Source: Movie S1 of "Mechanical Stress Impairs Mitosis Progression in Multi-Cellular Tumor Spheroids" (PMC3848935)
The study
The authors grow multicellular tumor spheroids (3D aggregates of HCT116 human colorectal cancer cells) either freely in suspension or inside channel-shaped microdevices made of PDMS, a gas-permeable, inert polymer, whose walls restrict growth. Spheroids are placed in the channel when about 300 µm in diameter. The authors ask how this confinement affects the cells, in particular their proliferation and division.

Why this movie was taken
It is part of the basic description of spheroids grown in the microdevice. One spheroid, cultured in the channel for 6 days, was taken out and then filmed in suspension, with no channel walls around it. Transmitted light, widefield Zeiss Axiovert microscope, 10X objective; single panel, no fluorescent marker. The movie starts one minute after removal and covers 5.5 hours; 327 frames, so about 1 min apart if evenly spaced. There is a tiny time label at lower right, too small to read reliably. No scale bar is stated.

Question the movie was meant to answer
Does the outline of the spheroid change once it is out of the microdevice, and if so, how and over what time?

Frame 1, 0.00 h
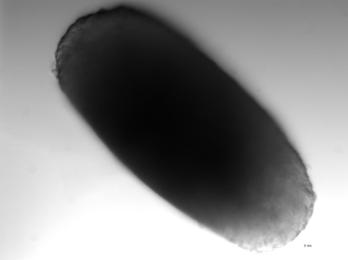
This spheroid is a cohesive mass of HCT116 colorectal cancer cells, held together by cell-cell adhesions and probably by some matrix the cells have deposited. In this line, spheroid assembly depends on P-cadherin, whereas E-cadherin, though expressed, can be lost without preventing it (PMC5773514). In suspension, proliferation, which is usually strongest in the well-supplied outer layers, enlarges such an aggregate about equally in all directions, and adhesion together with actomyosin tension keeps it round. In the channel, the side walls blocked sideways growth, so six days of division had to extend the tissue mainly along the open axis.

One minute after removal, the tissue still holds the channel's imprint: it is a rod a little over twice as long as wide, with two long, gently bowed flanks and rounded ends. Cells at the end caps, which probably faced open medium, form a rough, loosely bumpy margin, while the flanks look smooth, as expected of cells pressed against a wall, though soft focus there may hide some relief. The dark centre mostly reflects tissue thickness and cannot be read as necrosis.

Removing the walls tests how that shape is stored. Elastic stress should recoil within seconds to minutes, partly before filming began; surface tension should round the tissue over hours as cells rearrange; a shape fixed by growth and matrix should persist.

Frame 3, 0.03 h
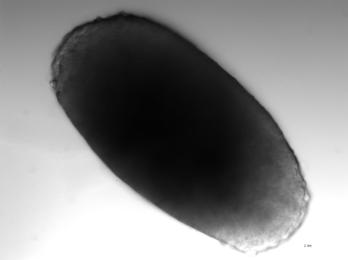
Freed of its walls, the tissue is already springing outward: within two minutes it has widened across its middle by roughly a tenth while shortening by only a few percent, so the nearly straight flanks now bow and the rod approaches an ellipse just under twice as long as wide. The widening is progressive, visible in the first minute and continuing in the second.

This is far too fast for division, which takes most of a day in HCT116, and for rounding by cell rearrangement. Elastic recoil is the likely cause: cells squeezed sideways by growth against PDMS, with their cortex and adhesions under load, relax once the wall's push is gone. Because the outline gained area, the tissue may also be taking up fluid between cells or thinning in depth; a roll showing a broader face could contribute. The flanks stay smooth now that focus is sharper, supporting real wall-flattening there, while the end caps remain ragged.

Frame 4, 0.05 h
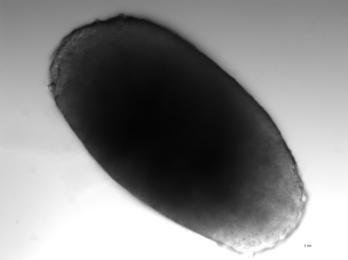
The spheroid's recoil is slowing but still running. Over this minute it widens by a further 2 to 3%, less than in either of the two minutes before, and shortens by under one percent, so it becomes an ellipse a little over 1.9 times as long as wide. One flank does nearly all the travelling while the opposite flank moves inward only slightly, so most of the advance is real widening with a small drift of the whole aggregate added.

A quick first expansion that then slows would fit a viscoelastic tissue. Cell cortices and adhesions would release stored compression first, leaving slower relaxation through fluid redistribution and cells sliding past one another. One interval is too short to tell how quickly the recoil is running out. The end caps keep their rough margins and the flanks stay smooth, so surface cells have not visibly rounded up or detached. The tissue is deforming as a cohesive whole, and most of the elongation built up in the channel remains.

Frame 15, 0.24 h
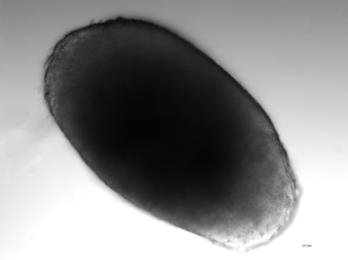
The spheroid finishes its fast recoil and passes into slower relaxation. Over about 11 minutes it widens by roughly another 6%, most of it in the first five or six minutes, and shortens by about 2%, leaving an ellipse about 1.8 times as long as wide. The rate falls smoothly from about four pixels of width per minute to a few tenths, as in a decay with a time constant near two minutes, followed by a slow tail.

This two-speed course supports viscoelastic release. After the quick elastic rebound, cells probably continue to recover shape as their actomyosin cortices remodel and fluid redistributes between them; small slips at cell contacts may contribute. Division cannot supply this change so quickly. Because width rises more than length falls, surface tension at constant volume does not simply explain it, unless the unseen depth shrinks or the tissue rolls.

The broader end widens by about 6% and the narrow one by only about 1%, perhaps because thicker tissue stored more compression. The margin stays continuous, so cohesion holds.

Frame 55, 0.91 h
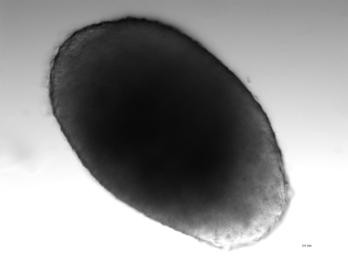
The spheroid has moved from mainly widening to slow rounding, and even that is fading. Over these 40 minutes it shortens by about 4% and widens by about 4%, reaching an ellipse about 1.65 times as long as wide, with nearly unchanged projected area. Most of the widening comes early; by the last quarter hour it has dropped to about half a percent in ten minutes. Both flanks move outward by similar amounts, so this is a change of shape and not a turn, although a slight tilt could add to the shortening.

Because length is now exchanged for width, the net gain in area seen earlier has stopped, as expected if most of the fast stored compression has been released. What remains fits a tissue flowing slowly under its own surface tension: adhesion and cortical contractility favour a smaller surface, and cells probably change shape and slip past neighbours, though no individual exchange can be followed here.

Both flanks now look finely scalloped, so wall-flattened surface cells may be starting to round up, although focus could contribute. The narrower end keeps its taper and ragged fringe, and the mass stays cohesive.

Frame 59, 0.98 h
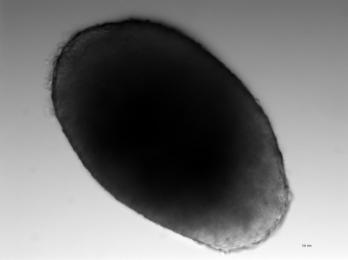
The spheroid does not measurably change shape over these four minutes: it stays an ellipse about 1.65 times as long as wide. Its outline is displaced mainly in a single step between two consecutive frames, so the sample as a whole was probably shifted, which says nothing about the tissue's own movement. At the slow rounding rate of the preceding quarter hour, only a few tenths of a percent would be expected here, too little to resolve. The stillness therefore fits slow viscous relaxation and gives no sign of a second recoil, but cannot show that rounding has stopped.

The darker interior comes with a drop in illumination across the whole field, so it does not indicate cell death or compaction.

The lower light shows the narrow end more clearly: its pale rim is a continuous, thin margin of tissue, set just outside a second inner contour. The broader end carries fine, fuzzy material outside its dense edge, already faintly present before, probably loosely attached cells or matrix rather than new shedding.

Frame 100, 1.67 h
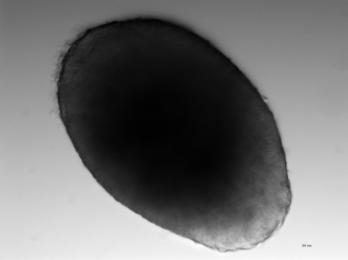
The spheroid starts widening again after its near-standstill. It barely changes for the first ten minutes, then widens by about 1.3% in every ten, roughly three times the rate just before, and so gains 4 to 5% over the interval while shortening by only one or two, reaching an ellipse a little over 1.5 times as long as wide. Only one flank moves outward; the opposite flank stays in place, and the aggregate turns slightly in plane.

Tissue flowing under adhesion and cortical tension should slow steadily, so a renewed rise on one side needs something more. The aggregate may be rolling to show a broader face or settling under its own weight, perhaps after being disturbed; swelling, or surface cells loosening on that flank, could also contribute. Projected area, flat over most of the previous hour, is rising again by about 2%, which fits any of these.

At the narrow end, the thin pale rim and its small shoulder merge with the inner contour into a smoother cap. Surface tension acts most strongly on such sharply curved margins, but a tilt would also hide them. A small refractile body on one flank becomes more prominent but stays attached; it is probably a loosely held surface cell or a fragment, and does not show a division. The broad end keeps its fuzzy fringe.

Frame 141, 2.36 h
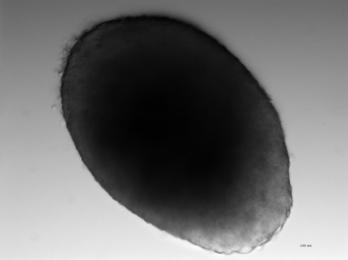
The spheroid is still broadening, more slowly than at its recent peak. It widens by about 3 to 4% with no measurable shortening, which leaves it about one and a half times as long as wide. The same flank carries nearly all of the advance while the other stays almost in place, and the aggregate turns by about two degrees. Tissue creeping against internal friction while adhesion and cortical tension pull on its surface should also shorten, so widening without shortening again points to some swelling, loss of unseen depth or a slow roll. Division could add a little volume over hours, but no division is visible.

Rounding is uneven. The narrow end stays a blunt, pale cap, with a shallow inflection where it meets one flank, so the cap's smoothing is incomplete. Its cells may be thinner-packed or mechanically different, or tilt may shape the profile.

The small refractile body shrinks to a faint nub, perhaps because that cell or fragment is flattening onto the surface or turning out of focus; no detachment is seen. The broad end's loose fringe persists, and the tissue remains cohesive.

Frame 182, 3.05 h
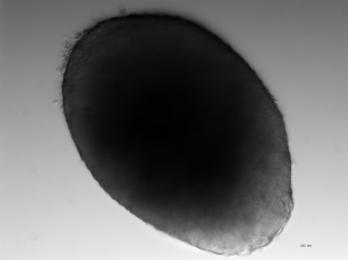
The spheroid keeps creeping toward a rounder form: it widens by roughly 2 to 3% over 40 minutes with no clear change in length, bringing it slightly below one and a half times as long as wide. One flank bows outward gradually while the opposite flank stays nearly in place, so this is not simple drift, although a slight turn or roll could exaggerate the asymmetry. Steady creep, with no new jump, still fits adhesion and cortical tension working against the friction of cells bound to their neighbours.

The pale narrow end resists rounding. Its shoulder and the shallow inflection beside it remain, perhaps because its cells or matrix differ mechanically from the bulk.

The loose fringe at the broad end looks somewhat fuller, and a small dark body stands out nearby on the margin. These are probably loosely attached cells or debris, made more visible by focus or rotation; I see no clear detachment or division. The main margin stays continuous, so the tissue remains cohesive.

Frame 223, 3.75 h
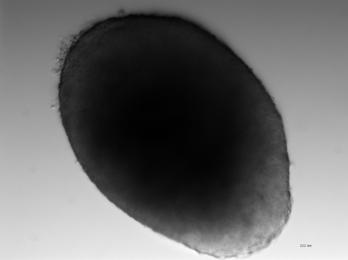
The spheroid has almost stopped becoming rounder. Over about 40 minutes it widens by only about 1% and lengthens by rather less, so it stays slightly below one and a half times as long as wide while its outline enlarges a little. One flank shifts outward while the opposite one moves slightly inward, so much of the apparent bulging is drift or a slight turn.

The outline is still far from a circle, so a spent surface tension is not the obvious reason for the stall. More likely, crowded, adherent cells resist sliding, or matrix and growth-fixed tissue architecture hold the remaining elongation. Lumen-free ovarian cancer spheroids squeezed through a channel also recover their shape slowly and incompletely (PMC11949850). A small enlargement in both directions fits swelling, growth or further flattening better than rounding.

The pale cap keeps its shallow inflection, and the far flank still has a blunt corner above the cap. These local irregularities suggest the tissue does not flow like a uniform droplet, though tilt could shape them too.

At the broad end, a few bright specks stand out more in the fringe, probably loose cells or fragments turning into focus. The dark marginal body stays attached, and no division or shedding is resolved.

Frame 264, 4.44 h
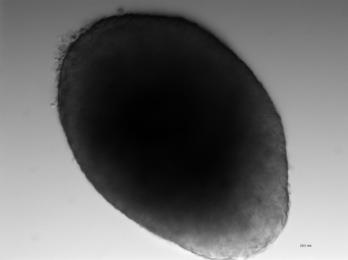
The spheroid has nearly stopped changing as a whole, while its surface still adjusts locally. Over about 40 minutes one flank moves outward while the other hardly moves, so any net widening is about 1%, with a turn of about a degree. The lower corner of the narrow cap now meets the edge of the field, but along the mid-axis the length is still measurable and is not decreasing, so the tissue is no longer trading length for width.

The clearest change is at the pale cap: on one side its bulging shoulder draws in gradually, almost in line with the flank. Adhesion and cortical tension would favour such smoothing, as surface cells settle against neighbours, but tilt could do the same. The blunt corner higher on that flank persists, and the broad end looks slightly flatter-topped, which a uniform liquid drop would not predict; matrix or stiffer cell groups may resist locally.

The broad end's fringe looks darker and more spread out, probably loose cells or debris shifting in focus. The dark marginal body remains attached, and I resolve no division or shedding.

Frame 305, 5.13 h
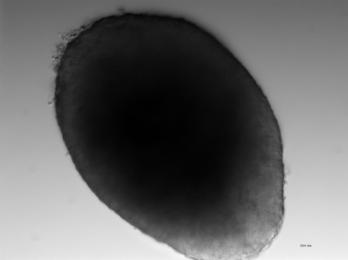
The spheroid has almost settled: over about 40 minutes one flank advances while the opposite one retreats by rather less, as the aggregate drifts and turns by roughly two to three degrees, and net widening is 1% or less. Along the mid-axis, still inside the field although a corner of the cap is cut off, length is steady or slightly greater, so the proportions no longer change. Tension from adhesion and the actomyosin cortex probably still pulls on the surface, but too weakly to drive measurable rounding through crowded, adherent cells.

Local smoothing continues: the blunt corner above the pale cap softens into a gentler curve, though the flank below it stays straight and the shallow inflection on the cap's other side persists. That fits surface cells settling slowly around a stiffer or matrix-held core, but tilt could contribute.

Small bodies on the margin and the broad-end fringe remain attached, and no division is resolved. So far, the fast recoil and the slower broadening have removed only part of the channel-imposed elongation; rearrangement over a longer time, growth or both might remove the rest.

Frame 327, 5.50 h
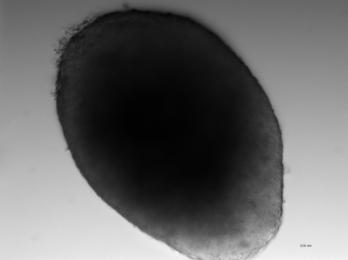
The spheroid changes shape almost imperceptibly: over these 22 minutes it drifts and turns by about a degree in plane. The marginal bodies show this, because those on one flank advance toward the broad end while those on the opposite flank barely move or shift slightly the other way, as on a cohesive body turning as a unit. Any net widening is about half a percent, and the inward-moving flank is not contracting.

A few darker spots become clearer in the pale cap, probably cell clusters or surface debris coming into focus; they do not establish death or division. The shallow inflection beside the cap remains.

Over the whole movie, the tissue widened fast within minutes, slowed almost to a halt by about an hour, broadened again on one flank and then slowed over the remaining hours, going from just over twice to just under one and a half times as long as wide. The early recoil suggests stored compression. The later broadening could combine viscous rearrangement with swelling, flattening or a roll. The remaining elongation may reflect matrix, growth-set architecture or simply relaxation too slow for this movie.

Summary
HCT116 cells adhere into a cohesive aggregate. During six days in the channel, wall pressure probably directed its growth along the open axis, storing lateral compression. One minute after removal (0.00 h) the spheroid is still a rod just over twice as long as wide, with smooth flanks. It widens by about a tenth within two minutes and reaches roughly 1.8 times as long as wide by 0.24 h. The fast part decays with a time constant of about two minutes, a speed that points to elastic recoil of cell cortices and adhesions. The tissue then shortens as it widens, reaching about 1.65 by 0.91 h, and widening almost stops. From about 1.15 h it picks up again on one flank, peaks by about 1.5 h, and carries the ratio to slightly over 1.5 by 1.67 h and just under 1.5 by 3.05 h. Adhesion and cortical tension working against friction between cells could drive the slow phase, but not its renewed acceleration, which suggests a roll, settling or swelling. No neighbour exchange is resolved. By 5.50 h change is barely measurable and the aggregate remains an asymmetric oval with a pale, blunt narrow cap. Division is too slow to explain the early change, and none was seen. The tissue stayed cohesive throughout.

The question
Yes, the outline changes: the rod relaxes into a broad oval without becoming round. Of the roughly 40% total widening, a little over 40% occurs by 0.24 h and just over half by 0.91 h; after a near-pause, most of the rest follows by 3.75 h. Shortening is much smaller, roughly a tenth, and is complete by about 1.7 h; length then creeps back up by 2 to 3%, so the proportions hardly change after about 3 h although the outline still enlarges slightly. The 0.00, 0.24, 0.91, 1.67 and 3.75 h frames show this clearly; by 5.50 h a corner of the narrow cap is cut off, so final length holds only along the mid-axis. The movie answers how and when the outline changes, but only partly why. It misses the first minute, shows one spheroid in projection, and cannot separate elastic recoil, swelling, tissue flow and roll, or tell whether the remaining elongation is permanent.

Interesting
1. Projected area grows by roughly a fifth to a quarter, in two episodes: about 5% in the first ten minutes, then, after a flat hour, more than a tenth between about 1 h and the end. The tissue may swell, lose depth or roll, and growth may add to the late part. I am confident of the area gain, unsure of its cause. Light-sheet volume imaging with osmotic changes would test it.

2. The narrow cap stays pale, with a persistent inflection, while the rest rounds. Its cells or matrix may be thinner or mechanically different from the bulk. The asymmetry is clear, though tilt may contribute. Local indentation, matrix staining and rotated views would test this.

3. A loose fringe at the broad end becomes more conspicuous from 1.67 to 5.50 h while the main margin stays continuous. It could be dying cells, weakly adherent cells or matrix at a formerly open end; in HCT116 cultures, a few cells that have lost P-cadherin stay loose at the spheroid border (PMC5773514). Its presence is fairly certain; growth or shedding is not, given focus changes. Viability dyes, P-cadherin staining and focal stacks would distinguish these.

